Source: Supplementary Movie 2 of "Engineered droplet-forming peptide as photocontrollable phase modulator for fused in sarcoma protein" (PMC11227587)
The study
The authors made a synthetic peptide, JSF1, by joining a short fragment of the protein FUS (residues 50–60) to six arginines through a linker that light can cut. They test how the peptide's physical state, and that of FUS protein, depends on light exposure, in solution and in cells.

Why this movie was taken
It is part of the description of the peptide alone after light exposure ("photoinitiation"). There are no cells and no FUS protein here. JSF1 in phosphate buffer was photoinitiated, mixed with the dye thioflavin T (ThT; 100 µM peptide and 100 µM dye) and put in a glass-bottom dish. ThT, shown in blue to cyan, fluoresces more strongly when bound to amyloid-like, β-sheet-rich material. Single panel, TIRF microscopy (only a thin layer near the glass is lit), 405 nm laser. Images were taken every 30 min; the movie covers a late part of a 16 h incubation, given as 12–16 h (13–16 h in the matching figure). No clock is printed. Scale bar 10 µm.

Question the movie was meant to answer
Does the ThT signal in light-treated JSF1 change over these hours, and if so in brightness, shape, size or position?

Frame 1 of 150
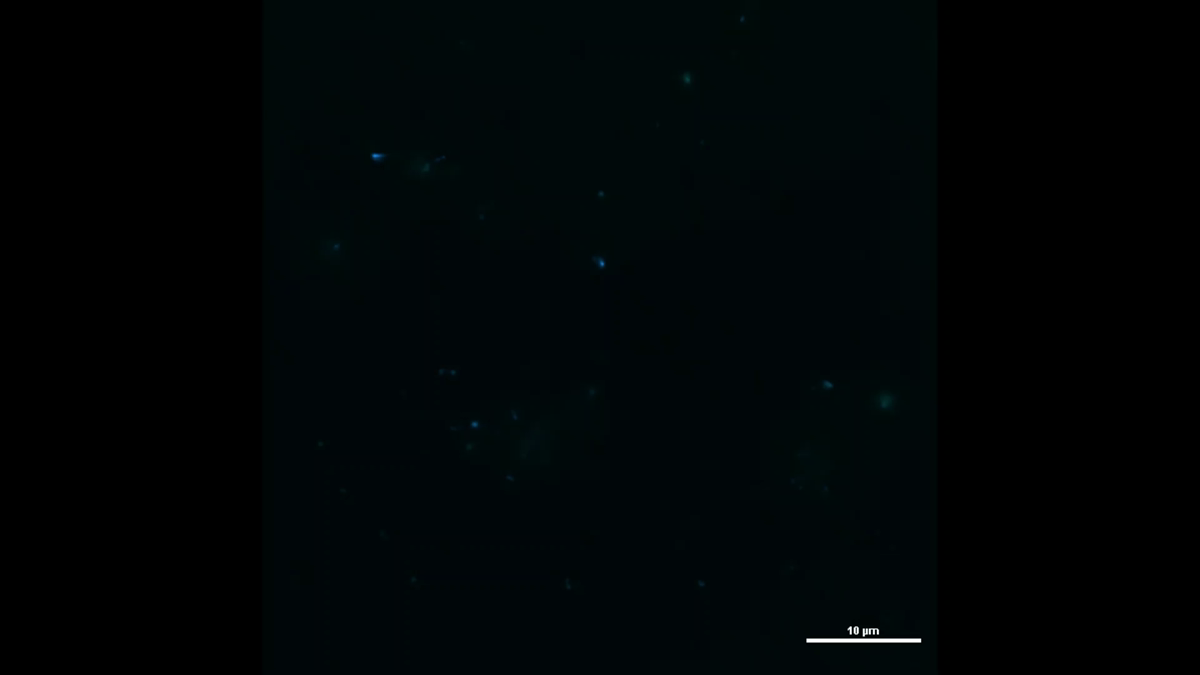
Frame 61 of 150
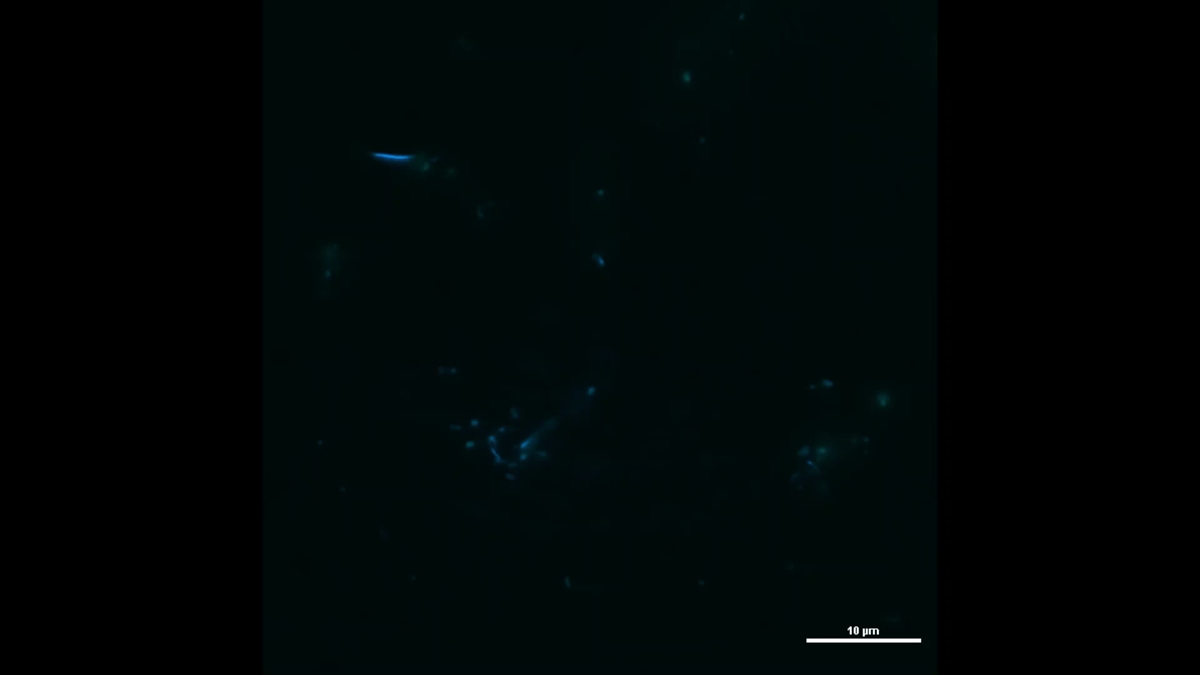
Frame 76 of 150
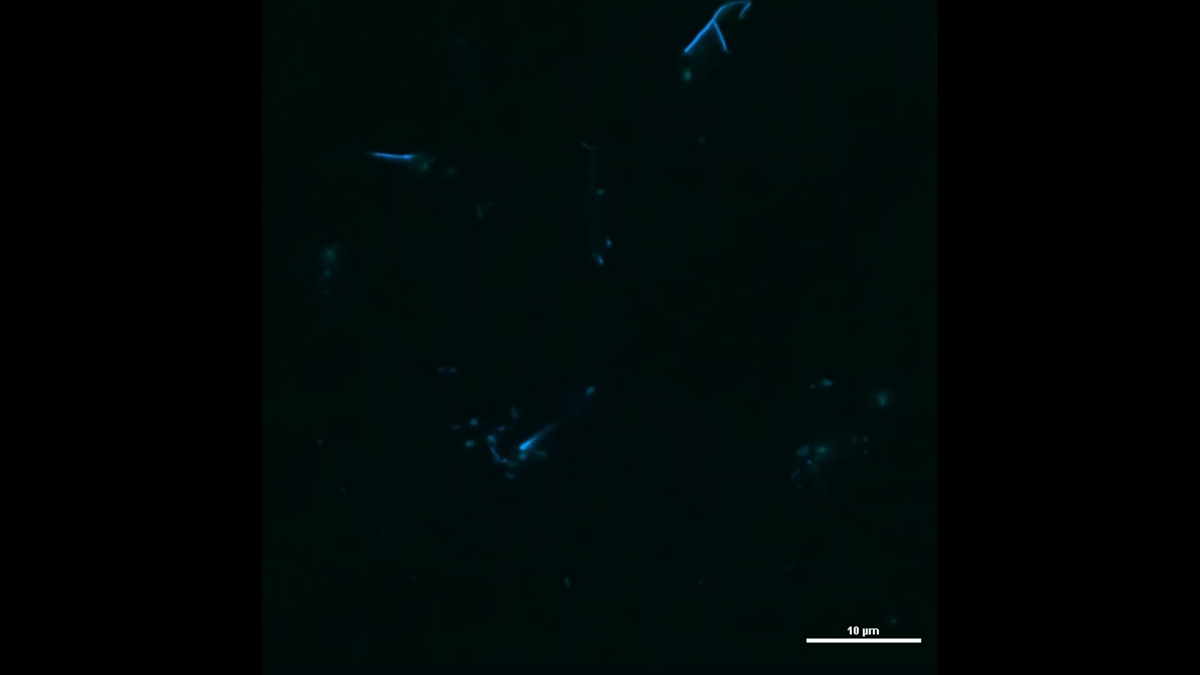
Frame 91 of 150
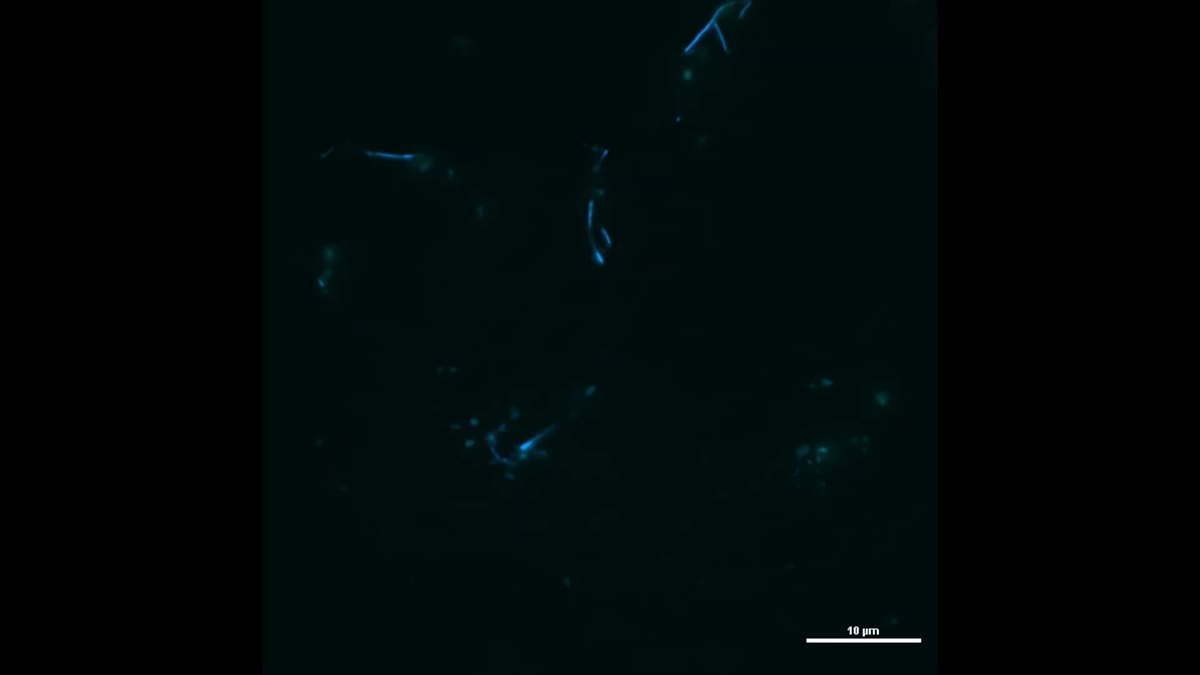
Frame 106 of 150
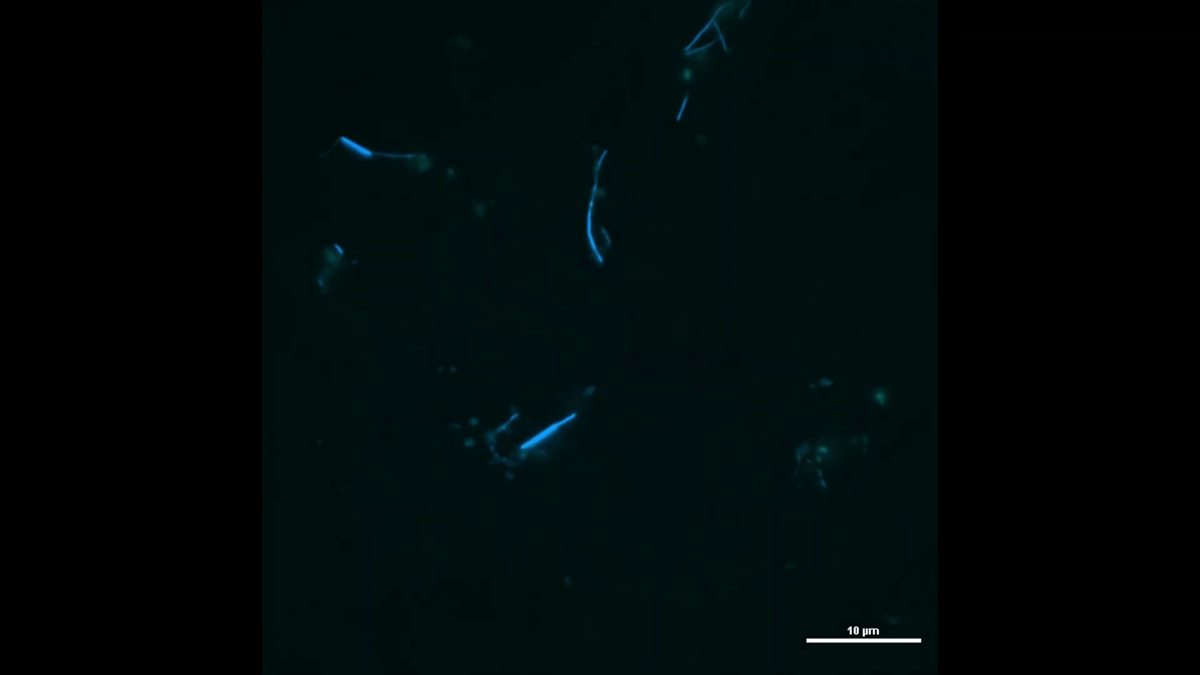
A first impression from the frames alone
Fixed puncta and faint haze mark a fibre's path before it fills in between them. Seen: two puncta present in the first image lie at the future lower end and beside the middle of the central fibre. A faint column is visible one image before the fibre, then bright end pieces appear with a dim middle, and then one continuous line of about 10 µm. The first rod also has a separate faint strand across a dark gap that fills one image later. Inference: the gap-filling pattern is hard to explain by simple growth from one tip. It suggests that long fibres already exist above the glass, touch at a few points and zip down, or that several seeds grow and join along one line. If landing dominates, the apparent growth steps here measure adhesion, not polymerisation.

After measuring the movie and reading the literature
One amyloid fibre seems to swing and land
In a movie presented as amyloid fibre formation at a glass surface, one fibre is first seen as a fading streak that swings a few degrees around a fixed end over about an hour and then lights up along its length between two images, which suggests that this fibre settled onto the glass, although growth cannot be excluded for the others.

No measurement of height above the glass exists for this movie: there is no z-stack, no coated-glass comparison and nothing faster than 30 minutes. Landing is therefore inferred, and the direct case for it rests on one of twelve line segments.

The movie is offered as fibre formation by a light-treated FUS peptide and contains ten images. The first reader noticed that fibres seem to be marked out in advance and then filled in. For the central fibre that is partly right. The lower punctum sits at the future end and has the fibre's colour. The middle one lies half a micrometre to the side, is greener, and remains as a bump, so it is probably not a contact. The faint column is marginal at frame 76 and not separable from compression before that. At frame 91 there are three bright segments with two dim gaps; at frame 106, one line. Touching at several places and joining of seeds both fit.

The strongest evidence is the streak. It fades away from a fixed bright end and its axis turns from about -7 to -4 to -1 degrees in both colour channels. A new test asked whether these were two different fibres: the signal at the old position falls from 16 to 4 levels as the axis turns, so along the shaft it looks like one moving object. Its reach is the same in images 6 and 7, then it becomes nearly even over several micrometres in one interval. A growing tip does not turn its finished shaft. A tethered, tilted fibre that lies down would do all of this.

Several measurements go the other way. Between images 4 and 6 the streak's reach and brightness increase, and its decay length shortens, so it was not simply descending and may have been growing. Faint signal near the far end stays off axis afterwards. At least four of twelve segments extend from an existing bright end, as growth would, and two appear with no useful precursor. The first rod's gap fills while the older rod dims, which suggests movement but does not prove it. Isolated puncta are steady, so gain or focus is not the cause.

The paper calls the record fibrilization. Fig. 2i shows the first rod's gap and its filling without comment. Supplementary Figs 4, 9 and 15 do not show where fibres form. The nearest paper opened describes true stepwise growth of another amyloid. What remains is a modest caution: in this movie one apparent growth step is probably a fibre settling.

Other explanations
1. In-place growth plus joining of seeds (about 0.35 for the central fibre, 0.1 for the streak). For: three segments in image 7, then one line; puncta near later fibres above chance. Against: one smooth curve, faint signal in the gaps.
2. Tip growth between images (about 0.15 for the central fibre, 0.15 for the streak's last step; probably the commonest event elsewhere). For: at least 4 of 12 segments extend from an existing bright end; the first rod lengthens in images 3-5; streak reach increases in images 4-6. Against for the streak: rotation, and a tail along the path beforehand.
3. Growth of a free, tilted fibre that then settles: growth and landing combined. Fits all streak data and cannot be separated from pure landing.
4. Thickening or more dye on a fibre already on the glass (about 0.1). Against: axis rotates, precursor is broader.
5. Focus, TIRF-angle or gain change (under 0.1). For: background rises 13 to 26 levels, images 7-10, and puncta blur in image 10. Against: isolated puncta steady between images 7 and 8.
6. Compression artefact: likely for the central column before frame 76; unlikely for image 7 or the streak.
7. ThT orientation with polarised light: untested.

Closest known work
Nearest opened: PMC12912973 (passages), high-speed AFM of RolA amyloid rodlets: stepwise growth at both ends with pauses, faster beside neighbours. Same: non-steady amyloid growth on a surface. Differs: real tip growth at 12.75 s per frame, nm per minute, no landing.
PMC10288637 (passages): Aβ42 dSTORM; aggregates detach from seeds and small fibrils later sit on the glass. Same: material exchanges between solution and glass. Differs: fixed time points, no pivot or gap filling.
PMC8706126 (passages): Aβ1-40 adsorbs and aggregates at glass; BSA suppresses it. Differs: no fibres landing.
PMC8294575 (passages): Orb2 droplets giving fibrils, no TIRF time-lapse.
PMC5319338 (passages): ThT quantification; nothing on landing.
Left as new: one time series of an amyloid fibre pivoting and then filling in under ThT-TIRF. That TIRF sees filaments only near the glass is established knowledge. Ten searches found no such sequence; classic ThT-TIRF fibril papers did not come up, so absence from print is not shown.

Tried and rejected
Gain or focus jump as cause of filling (puncta steady). Middle punctum as a contact point (off axis, greener). Central haze before frame 76 (p 0.07 or worse). Drift as cause of rotation (1 px or less; offset grows with distance from the fixed end). Two separate fibres on old and new axis: largely rejected along the shaft because the old position empties, not at the far end. A general landing rule: rejected by the census, 1 of 12. Glow near the streak in image 1 as fibre: green like the blobs, not used.

